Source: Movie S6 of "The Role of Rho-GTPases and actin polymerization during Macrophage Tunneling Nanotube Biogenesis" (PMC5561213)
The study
The authors use live-cell and super-resolution imaging, inhibitors and protein depletion in mouse RAW/LR5 macrophages to study how tunneling nanotubes (TNTs) form. They define TNTs as thin membranous structures at least 8 µm long that connect two cells and run above the substrate.

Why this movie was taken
It is part of the basic description of TNTs in untreated cells, and is the second of two examples. RAW/LR5 cells stably expressing GFP-CAAX (green, plasma membrane) were labelled with the lipophilic dye DiI (red, used to follow labelled cellular material) for 15 min, washed, plated and incubated overnight. They were filmed at 37 °C in RPMI with 5% FBS, using a 60x oil objective and a cooled CCD camera. It is a single panel with the two colours merged. The methods give one image every 10 s for 10 min, which fits the 61 frames; no clock is printed. The length of the scale bar is not stated for this movie.

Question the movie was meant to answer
What does the DiI-labelled material do over time in two connected cells and in the connection between them?

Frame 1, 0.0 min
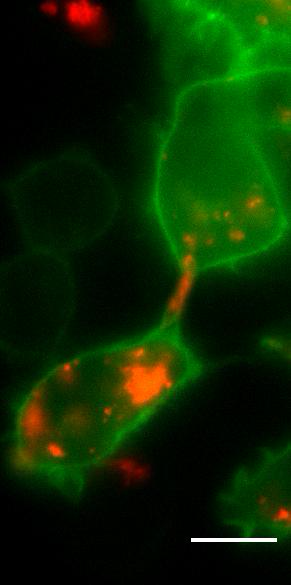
Two macrophages are joined by a membrane bridge that already holds DiI-labelled cargo. GFP-CAAX, anchored in the plasma membrane by its lipid tail, outlines both cells and continues along the sides of the bridge, which widens into a cone where it leaves the dye-rich cell. In other work, thin macrophage nanotubes contain only F-actin and thicker ones also microtubules (cited in PMC11011538), so motors could haul vesicles along them; neither cytoskeleton is labelled here.

DiI enters the plasma membrane and is internalised over hours. After overnight culture, its spots are probably endosomes and lysosomes. The dye-rich cell holds a large cluster, probably crowded late endocytic compartments, plus smaller spots near its far end. Its partner has only scattered small spots, mostly in the half facing the bridge. Between them, an elongated DiI-positive body, or several vesicles in file, fills much of the bridge. Two compact spots at its front already overlap the partner's outline, so part of this cargo lies at or inside the partner's margin from the start.

That arrangement suggests traffic, but one frame gives no direction. Because the cells were themselves labelled with DiI, spots in the partner need not have been transferred. Overlapping outlines also cannot prove an open channel. The movie will test whether this material moves, which way, and whether it goes further into either cell body.

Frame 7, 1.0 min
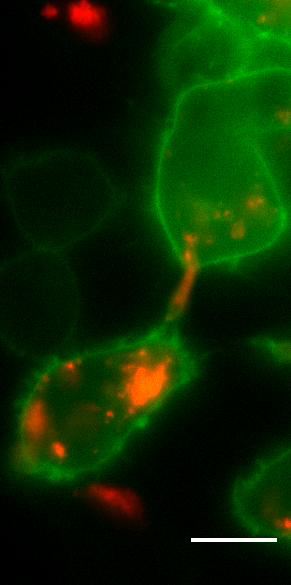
The bridge's cargo is already creeping toward the partner cell in this first minute, while the dye-rich cell's edge remodels much faster. The rear of the DiI-positive body leaves the cone and advances by just under a tenth of a scale-bar length, whereas its two front spots hardly shift, so the body begins to shorten. Slow transport, tension along the bridge or retraction of the partner's own swollen protrusion could do this. No spot leaves the body for either cell. Endosomes in both cell bodies only jiggle or shift slightly, and the dye-rich cell's big cluster stays near the bridge.

At that cell's far end, a thin membrane sheet folds back into the margin, mostly between 0.2 and 0.5 min, leaving a GFP-CAAX-rich rim. This speed fits a ruffle or lamellipodium losing actin support, with actomyosin perhaps pulling it in. A fine thread near the bridge base, which at first spans the gap to a neighbouring cell, bends, shortens and nearly disappears, through retraction or loss of focus. The bridge persists through both changes, so it is more stable than these protrusions.

The DiI-positive material just outside moves away and elongates without a visible GFP-CAAX outline; it may sit in an unlabelled or dim cell, or be loose debris.

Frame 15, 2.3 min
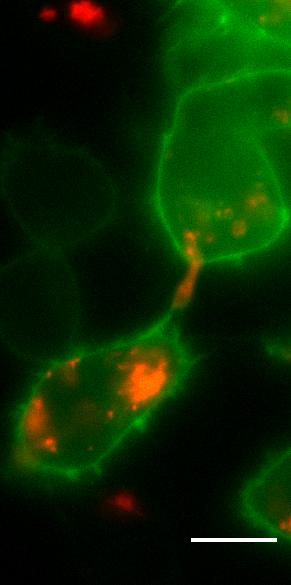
The bridge remodels at its root in the dye-rich cell while its cargo keeps creeping toward the partner. The broad GFP-CAAX cone draws out into a slimmer point, carried from about 1.7 min by two membrane struts with a darker gap between them. Tension along the bridge, or loss of the ruffled membrane around its base, could do this. The rear of the DiI-positive body continues to advance at about the pace of the first minute, and it now looks like a bulge behind a narrower neck. Its front spots shift less and stay just inside the partner's margin, so the body compacts rather than moving as a unit, and no spot can be followed deeper into the partner.

In the dye-rich cell, a compact endosomal spot at the far end becomes two-lobed, through rotation or separation of clustered vesicles. The rim left by the folded sheet thins and puts out fine spikes, most visible at 1.5–2.0 min and then shorter, probably filopodia or retraction fibres. The big cluster stays in place.

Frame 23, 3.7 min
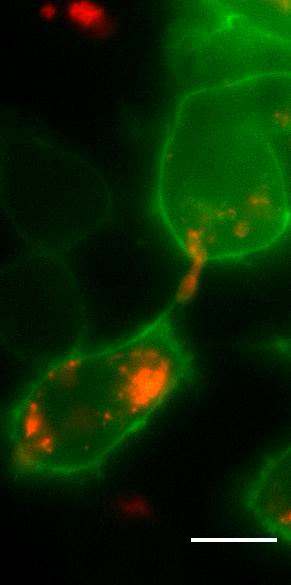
The bridge's cargo creeps toward the partner cell but does not empty into it. The near end of the DiI-positive body draws a little farther from the dye-rich cell, leaving a thin GFP-CAAX-positive thread between them, while its far end stays just inside the partner's edge. The body therefore seems to shorten or bunch up, keeping a bulge behind a narrow waist. Slow transport against an obstruction could do this, but so could tension on the bridge. The partner's own endosomes shift only slightly, and none can be traced from the bridge.

At the bridge root, the gap between the two struts fills with GFP-CAAX signal by about 3.5 min, making a broad triangular base again. The earlier slimming was thus reversible, probably membrane ruffling around a stable bridge.

At the dye-rich cell's far end, a small protrusion swells at 2.8–3.2 min and then flattens. The endosomal patch beside it resolves into brighter compact spots, through clustering or movement into focus.

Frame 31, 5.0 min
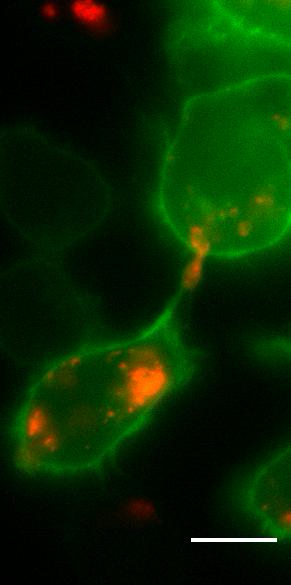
The bridge's cargo keeps edging toward the partner cell, still without visible delivery. The rear of the DiI-positive body advances along the bridge, faster again after slowing around 3–4 min, while its front lies no deeper inside the partner than before. The partner's margin at the bridge has meanwhile drawn back slightly from the dye-rich cell, and the front has shifted by about as much. The body is therefore shortening into two lobes joined by a waist at the partner's margin. The margin's retreat is much smaller than the rear's advance, and the partner's nearby endosomes barely shift, so drift of that whole cell does not explain it. Motor-driven transport meeting a narrow entry would fit, but so would elastic recoil or membrane tension.

Behind the cargo, the dye-rich cell's GFP-CAAX-rich cone extends up the bridge and again resolves into struts, the brighter one continuous with the thread. This repeats the earlier slimming, so the root probably cycles between ruffled and drawn-out states. The cell's big endosomal cluster does not visibly feed the bridge.

At the far end, a small endosomal spot merges with or moves behind its larger neighbour by about 4.2 min. A dim neighbouring cell, in contact with the dye-rich cell, starts to spread a ruffled edge along its margin, probably by actin assembly.

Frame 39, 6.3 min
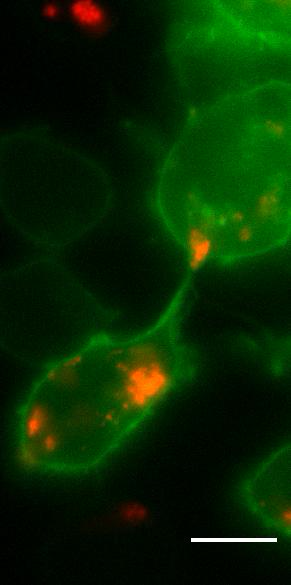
The bridge's cargo now draws most of its rear lobe into the partner's margin, its fastest movement so far. The rear lobe advances mainly between 5.5 and 6.2 min, at about 0.2 scale-bar lengths per minute, while the front stays nearly fixed, so the two lobes close into one brighter, wedge-shaped body with its tip still in the bridge mouth. The waist disappears, so any narrow entry was passable or deformable. The body's total DiI signal does not rise as it brightens, so existing membrane is packing together rather than new material arriving.

The partner's edge and nearby endosomes shift slightly toward the dye-rich cell, opposite to the cargo. This helps the margin envelop the body but cannot explain its advance. From about 5.7 min GFP-CAAX-positive internal membranes brighten near the cargo as the partner's outline starts to blur. The dye-rich cell's far edge stays sharp, so the partner is probably rounding or lifting and exposing another level of its interior. Motor transport or actomyosin pulling would fit the advance; so would the partner reeling in its own swollen protrusion, so donor-to-recipient transfer remains unproven.

Behind the cargo, a longer GFP-CAAX-positive thread remains continuous with the drawn-out root, so the link survives the cargo's passage. From about 5.5 min a faint fine process spans the gap between a neighbouring cell and the root, with contact visible only in projection.

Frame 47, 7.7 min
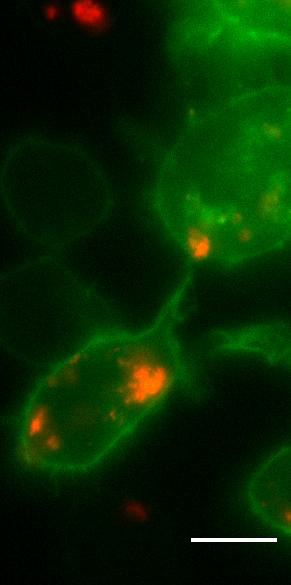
The partner cell's margin now encloses the bridge's cargo completely, at least in projection. The DiI-positive body draws its trailing tip out of the bridge mouth over about a minute, while its front hardly advances, so the wedge rounds into a compact, two-part cluster just inside the margin. No spot travels deeper, and the partner's nearby endosomes keep their places. The cluster may be held by cortical actin or still lie in the bridge's swollen end; overlap in widefield cannot distinguish this from entry into the cytoplasm. GFP-CAAX-positive internal membranes beside it keep brightening while the partner's outline blurs, which fits a continuing change in that cell's height.

The emptied bridge persists as a thin GFP-CAAX-positive thread, dimmer next to the partner, probably because it is narrower there or slightly out of focus. Fine side projections come and go along its shaft and root, suggesting continuing membrane activity. The dye-rich cell's big cluster sends no visible second load.

The neighbouring cell's fine process still spans toward the bridge until about 6.7 min. The same cell pushes a broad, folded GFP-CAAX-positive sheet toward the bridge root, rapidly by 6.8 min and then more slowly, and the sheet itself stops short of the root. This is probably an actin-driven lamellipodium or ruffle.

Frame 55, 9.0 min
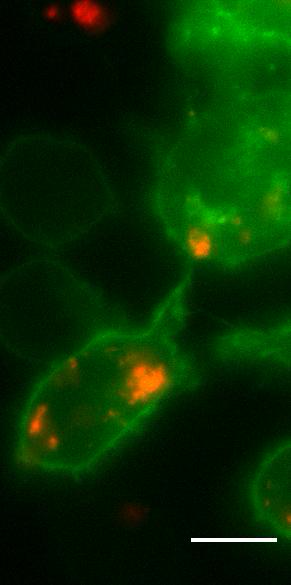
The cargo has stopped at the partner cell's margin. The DiI-positive cluster stays compact just inside the bridge mouth, with no spot leaving it or re-entering the bridge. After the earlier advance, this pause suggests tethering, perhaps in cortical actin, or confinement in the bridge's swollen end. The dye-rich cell's large cluster also stays put, so no second load follows.

The bridge remains thin and faint beside the partner, while its root keeps remodelling: GFP-CAAX-positive membrane fills in along one side of the shaft, then by 9.0 min resolves into two struts around a dimmer gap. Next to its large cluster, the dye-rich cell pushes out a small sheet, broadest at about 8.0 min and already shrinking by 9.0 min, probably a transient actin-driven ruffle.

The neighbouring cell's sheet folds and broadens, then narrows without advancing. By about 8.7 min, a very faint fine thread again spans from the bridge root toward it, much like the one at 5.5–6.7 min. The two cells therefore probably probe each other repeatedly with filopodia, although the thread could be a retraction fibre or nascent connection; its origin and any contact are unresolved.

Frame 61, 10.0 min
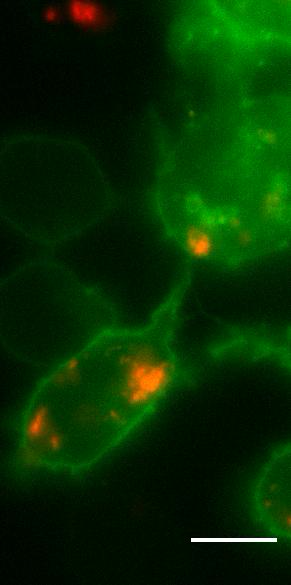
The partner cell keeps the cargo it took in at its margin, and the movie ends without any onward delivery. The DiI-positive cluster rounds slightly but stays just inside the bridge mouth, and no spot leaves it. Over ten minutes the cargo therefore moved one way along the bridge and then stalled. Without a label specific to one cell, or depth information, this shows directed movement but not proven transfer into the partner's cytoplasm. The dye-rich cell's large cluster supplied no visible second load.

The bridge outlasts the passage as a thin GFP-CAAX-positive link. Its root stays split into two struts until about 9.8 min, then draws closer together, another turn of the earlier cycling. The sheet beside the large cluster shrinks to a faint remnant, so it was a transient ruffle.

The partner raises a pointed membrane fold on its far side, while the neighbour's sheet narrows into a sharper ridge. The fine thread between that neighbour and the bridge persists and bends, probably a slack filopodium or retraction fibre; contact remains unresolved.

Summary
Two macrophages stay joined by a GFP-CAAX-positive bridge while its DiI-positive cargo, probably endocytic membrane, shifts from the bridge to the partner cell's margin. The cargo starts as an elongated body filling much of the bridge, with its front already overlapping the partner (0.0 min). Its rear creeps toward the partner from the first minute, at just under a tenth of a scale-bar length per minute, and slows around 3–4 min. The front only keeps pace with small shifts of the partner's margin, so the body shortens, forming two lobes with a waist by 5.0 min. The rear lobe advances fastest at 5.5–6.2 min, about twice the early pace, and by 7.7 min the cargo is a compact cluster just inside the margin, where it remains until 10.0 min. Its total DiI signal falls only as fast as that of spots elsewhere, consistent with bleaching, so it compacts without visible gain or loss. The emptied bridge persists as a thin link. Its root in the dye-rich cell alternates between a broad cone and drawn-out struts, probably through actin-driven remodelling. That cell's large endosomal cluster supplies no visible second load. Motor transport, actomyosin pulling or the partner reeling in its own swollen protrusion could each explain the movement.

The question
The movie answers this partly. The bridge's DiI-labelled material moves one way, toward the partner, and gathers at its margin: compare 0.0, 2.3, 5.0 and 7.7 min. It then stalls, and no spot visibly moves deeper or returns by 10.0 min. Material in both cell bodies mostly stays in place, with small local rearrangements. The movie does not show where the cargo came from, since it was already in the bridge at the start and the cells were themselves DiI-labelled. Nor can widefield overlap show whether it entered the partner's cytoplasm. Directed movement is clear; cell-to-cell transfer is plausible but unproven.

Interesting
First, the cargo's rear moves about 0.7–0.8 scale-bar lengths in nearly eight minutes, with one faster phase. In the study's first example (Movie S5), the largest bridge cargo also creeps one way, about 0.6 bar lengths in ten minutes. Dynein–dynactin in living HeLa cells runs at about 1.2 µm/s (PMC13016606), far faster than this for any plausible bar length, so drag, tethering or membrane retraction may dominate. I am confident of the slow compaction but not its cause. Faster imaging with tubulin and actin labels, plus acute nocodazole or myosin II inhibition, would test this.

Second, GFP-CAAX-positive internal membranes, some ring-like, brighten beside the cargo from about 5.7 min, during its fastest advance. They could be endosomes or macropinosomes meeting it. Confidence is low, because the partner's outline blurs over the same period; the dye-rich cell's far edge stays sharp, so the partner itself probably rounds or lifts. Confocal stacks with Rab5, Rab7 and LAMP1 markers would help.

Third, two neighbouring cells with dim GFP-CAAX show no DiI spots above background in the frames examined at 0.0, 3.2, 6.5 and 10.0 min. They may express little GFP-CAAX and have taken up little dye. One spreads a ruffled edge along the dye-rich cell from about 4 min, so it is active. Viability staining and z-stacks would test the rest. Healthy unlabelled cells, if confirmed, could serve as recipients in co-cultures that test transfer directly.

